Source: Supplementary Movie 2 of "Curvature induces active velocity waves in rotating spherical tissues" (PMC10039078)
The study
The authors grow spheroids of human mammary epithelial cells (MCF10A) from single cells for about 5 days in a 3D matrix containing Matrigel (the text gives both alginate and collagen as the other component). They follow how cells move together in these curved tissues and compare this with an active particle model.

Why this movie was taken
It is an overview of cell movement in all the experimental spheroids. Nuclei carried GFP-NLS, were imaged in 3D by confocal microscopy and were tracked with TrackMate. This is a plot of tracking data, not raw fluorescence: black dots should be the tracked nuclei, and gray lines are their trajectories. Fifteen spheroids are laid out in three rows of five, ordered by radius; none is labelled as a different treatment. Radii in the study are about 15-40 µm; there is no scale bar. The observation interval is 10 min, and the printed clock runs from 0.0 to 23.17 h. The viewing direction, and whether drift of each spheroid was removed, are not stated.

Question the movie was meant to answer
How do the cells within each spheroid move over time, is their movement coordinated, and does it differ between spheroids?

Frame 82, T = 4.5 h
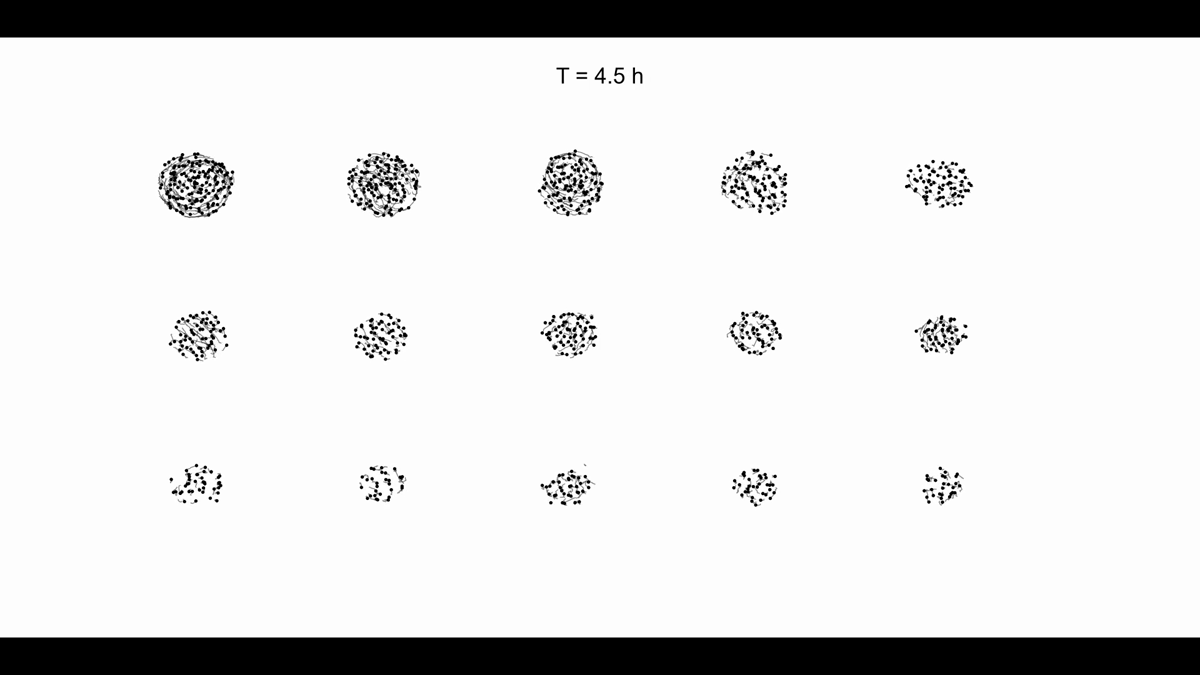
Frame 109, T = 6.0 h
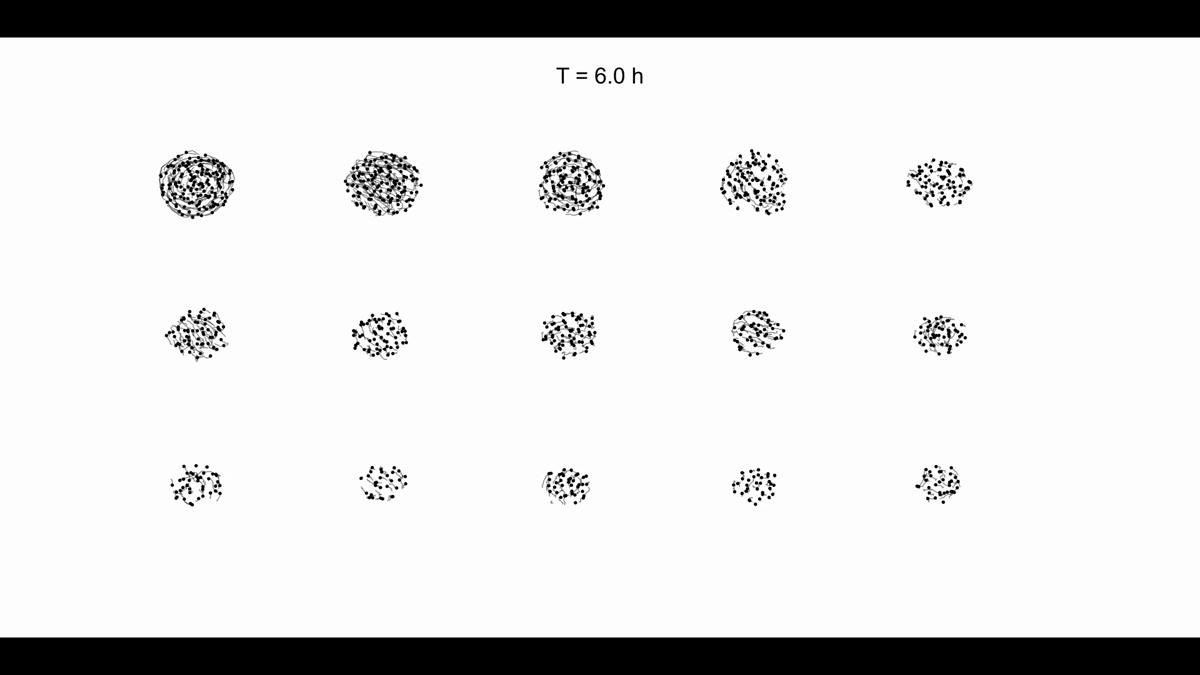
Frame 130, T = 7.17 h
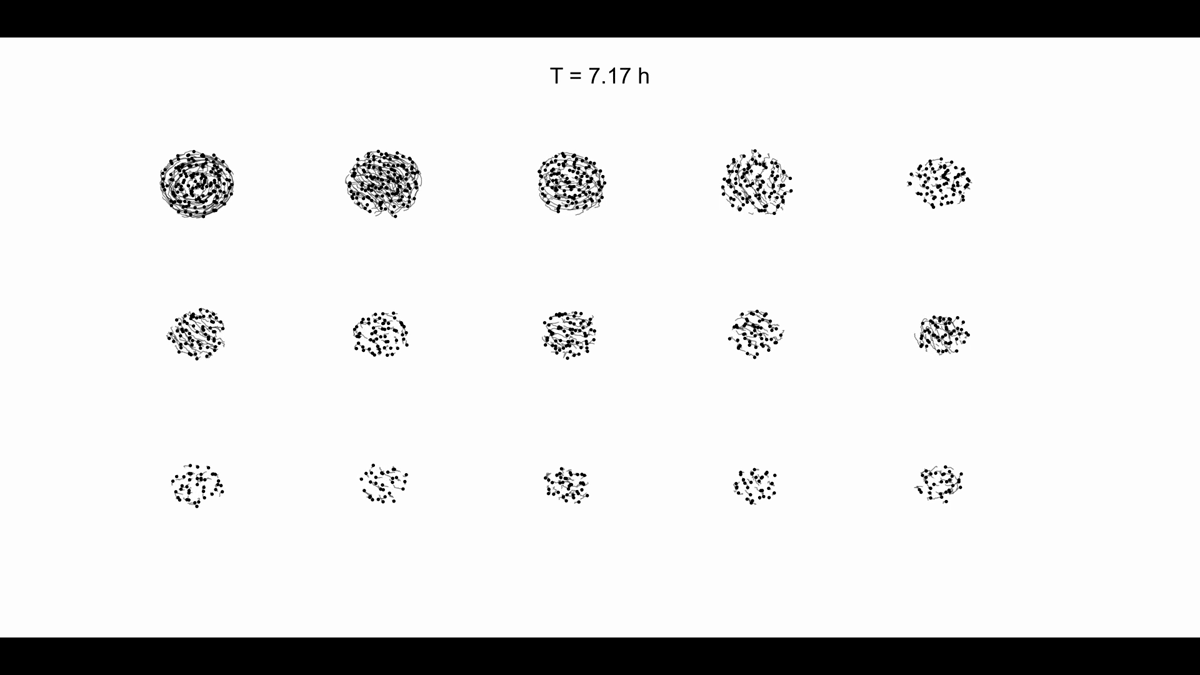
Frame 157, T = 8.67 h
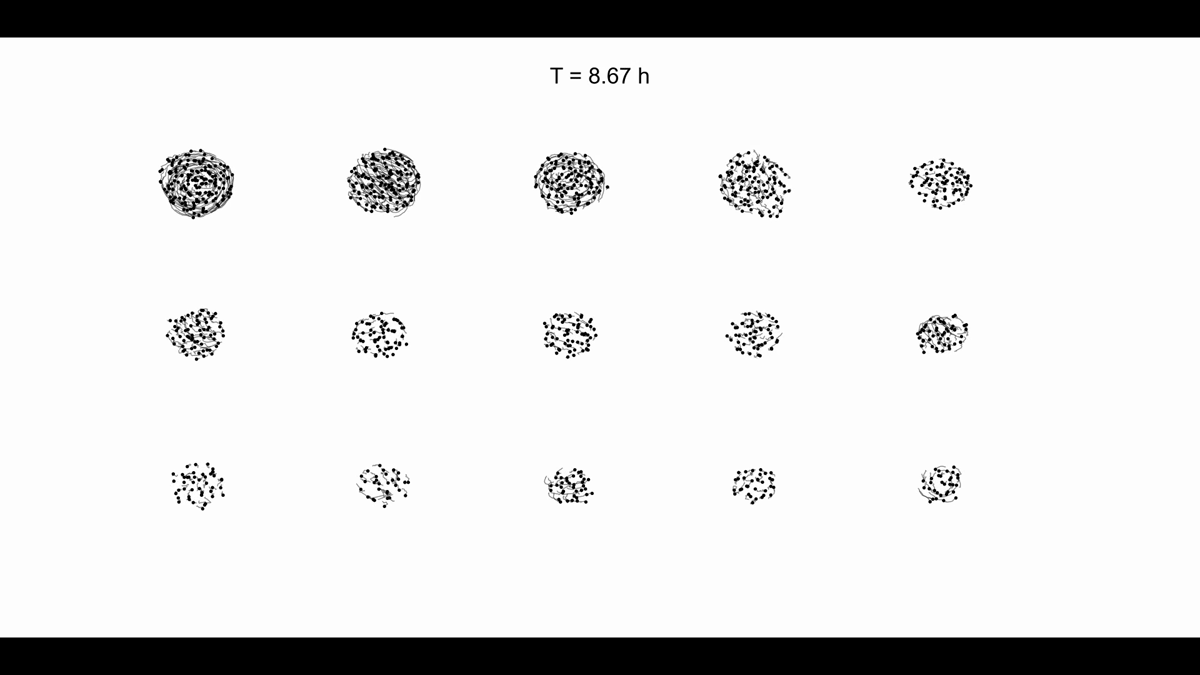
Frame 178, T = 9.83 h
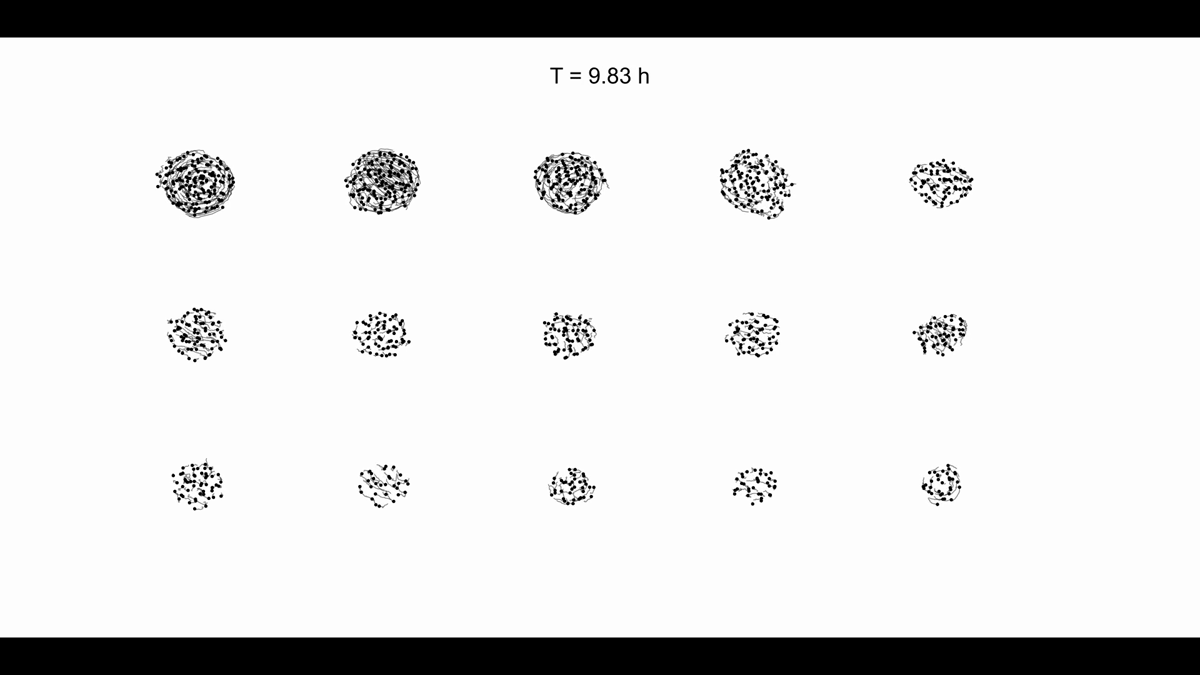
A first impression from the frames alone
Rotation continues for most of a day while its axis wanders, then dwells for hours in one orientation. Seen: the pattern changes from loops (4.5 h) to crossing paths (6 h), an off-centre hub (11 h), long parallel slanted paths (about 14-19.8 h), nested arcs (about 21 h) and steep paths (23 h), with motion visible throughout. Inference: the axis reorients while cells stay coordinated, but not at a uniform pace, since it holds one orientation for about five hours between faster changes. A smoothly diffusing axis and an axis transiently trapped by shape, packing or matrix predict different dwell times.

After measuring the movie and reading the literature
Cell ball spins around a mostly steady axis
In one of fifteen cell balls, rotation goes on all day about an axis that swings early and late but stays within about 30 degrees for some 15 hours between; the authors already plot this persistence, and random wandering can give a stay that long.

Spheroids of mammary cells rotate as a body. The question is whether the axis of the second-largest one wanders evenly or is held for hours and then released. Two limits come first: this is one spheroid of 15 over one day, and neither the original 3D tracks nor the matrix can be examined.

The movie shows only flattened tracks, so I recovered the rotation by matching dots between time points to a turning ball. In two simulated spheroids the median axis error is 6-8 degrees. The result agrees with a published autocorrelation curve, a plateau near 0.7, that I attribute to this spheroid.

The rotation is real and lasts the whole day (hourly speeds 0.17-0.50 rad/h). The trail patterns are real too, but they mislead about how far the axis moves. Large reorientations come at 1-4 h and after 22 h. Between them the axis stays within 30 degrees of one direction for 15.3 hours. The parallel paths at 14-19.8 h are the part of this stay when the axis lies near the image plane, and even then it moves 38 degrees end to end.

Is a trap needed? Plain diffusion gives stays of this length (P 0.09-0.43) but not such uneven turning (P about 0.01). If the axis diffuses faster when rotation is slow, the unevenness becomes marginal (P 0.04-0.17). Turning falls with speed in 14 of 15 spheroids. Fit error also grows at low speed and I did not separate the two, so the speed link is a measured association, not a cause.

Trapping by shape is not supported as a rule. This spheroid elongates roughly along its axis, but after the stay began, and the elongation remains when the axis leaves. Across spheroids the alignment is positive in 9 and negative in 6. Trapping by packing or matrix is untested.

The source paper already says the axis is commonly stable with random reorientations, plots the autocorrelation of each spheroid, reports longer persistence in larger ones and describes stable phases interrupted by reorientations in its model. In the parts I read it does not comment on the plateau; main Figs 2-5 and Fig. S3 were not opened as images.

I conclude that the persistent, wandering axis is confirmed and already in the source, the five-hour dwell is partly a projection effect, and trapping is possible but unproven. The deciding test is turning rate against speed and 3D shape in the original tracks of many large spheroids.

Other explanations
1. Plain rotational diffusion with one constant, about 20%. For: the length of stay is compatible (longest 25 deg stay P 0.09-0.43; tightest 6 h window 7.9 deg against simulated medians 8.0-11.6), a check. Against: hourly turning is more uneven (CV 0.80) than simulated (about 0.50; P 0.00-0.01). The simulations carried no measurement noise, which would raise the unevenness.
2. Trapping by shape, packing or matrix, about 20%. For: after subtracting the 17% horizontal stretch common to all spheroids, spheroid 2 is elongated 0.08-0.17 from 10.5 h at -41 to -71 deg, near its rotation axis (-37 to -57 until 21.5 h); correlation 0.70. Against: the stay began about 5 h, when elongation was 0.02-0.06; the elongation persisted as the axis left at 22.5 h (-52 against -15 deg); across 15 spheroids the correlation is positive in 9 and negative in 6, mean 0.05, p=0.13. Packing and matrix cannot be seen, so are untested.
3. Plot or fit artefacts (drift correction, lost tracks, splices, sign choice), about 10%. Against: a fixed simulated axis is recovered as fixed, there are no splices, the authors' 3D autocorrelation agrees, and sampled dot counts stay at 53-75.

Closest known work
Nearest: PMC10039078 (source, opened): same spheroids, same axis, autocorrelation per spheroid, stable phases broken by reorientations. Left over: dwell length of one spheroid, turning against speed, and axis against projected shape. PMC7903752 (passages opened): organoids differ in rotation speed and direction and not all rotate; the passages returned say nothing of axis wandering; it cites Wang 2013 on mammary acini, which I did not open. PMC12714399 (passages opened): rotational collective migration about a centre axis; no axis dynamics in the passages returned. PMC12424739 and PMC4686989 (abstract openings only, not opened): start of egg-chamber rotation; coherent rotation of confined sheets.

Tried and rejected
First dot threshold missed many nuclei, lowered. Raw long axis against rotation axis was biased by a horizontal stretch common to all spheroids, so it was subtracted. My autocorrelations for many slower spheroids are higher than those published, because choosing the sign by continuity favours persistence; for those I rely on Fig. S1i. A lagged test of elongation against axis gave at most 0.08 at any lag from -6 to +6 h, so no general shape-rotation coupling. Movie 3 was viewed, not digitised. Literature searches returned little on axis dynamics.

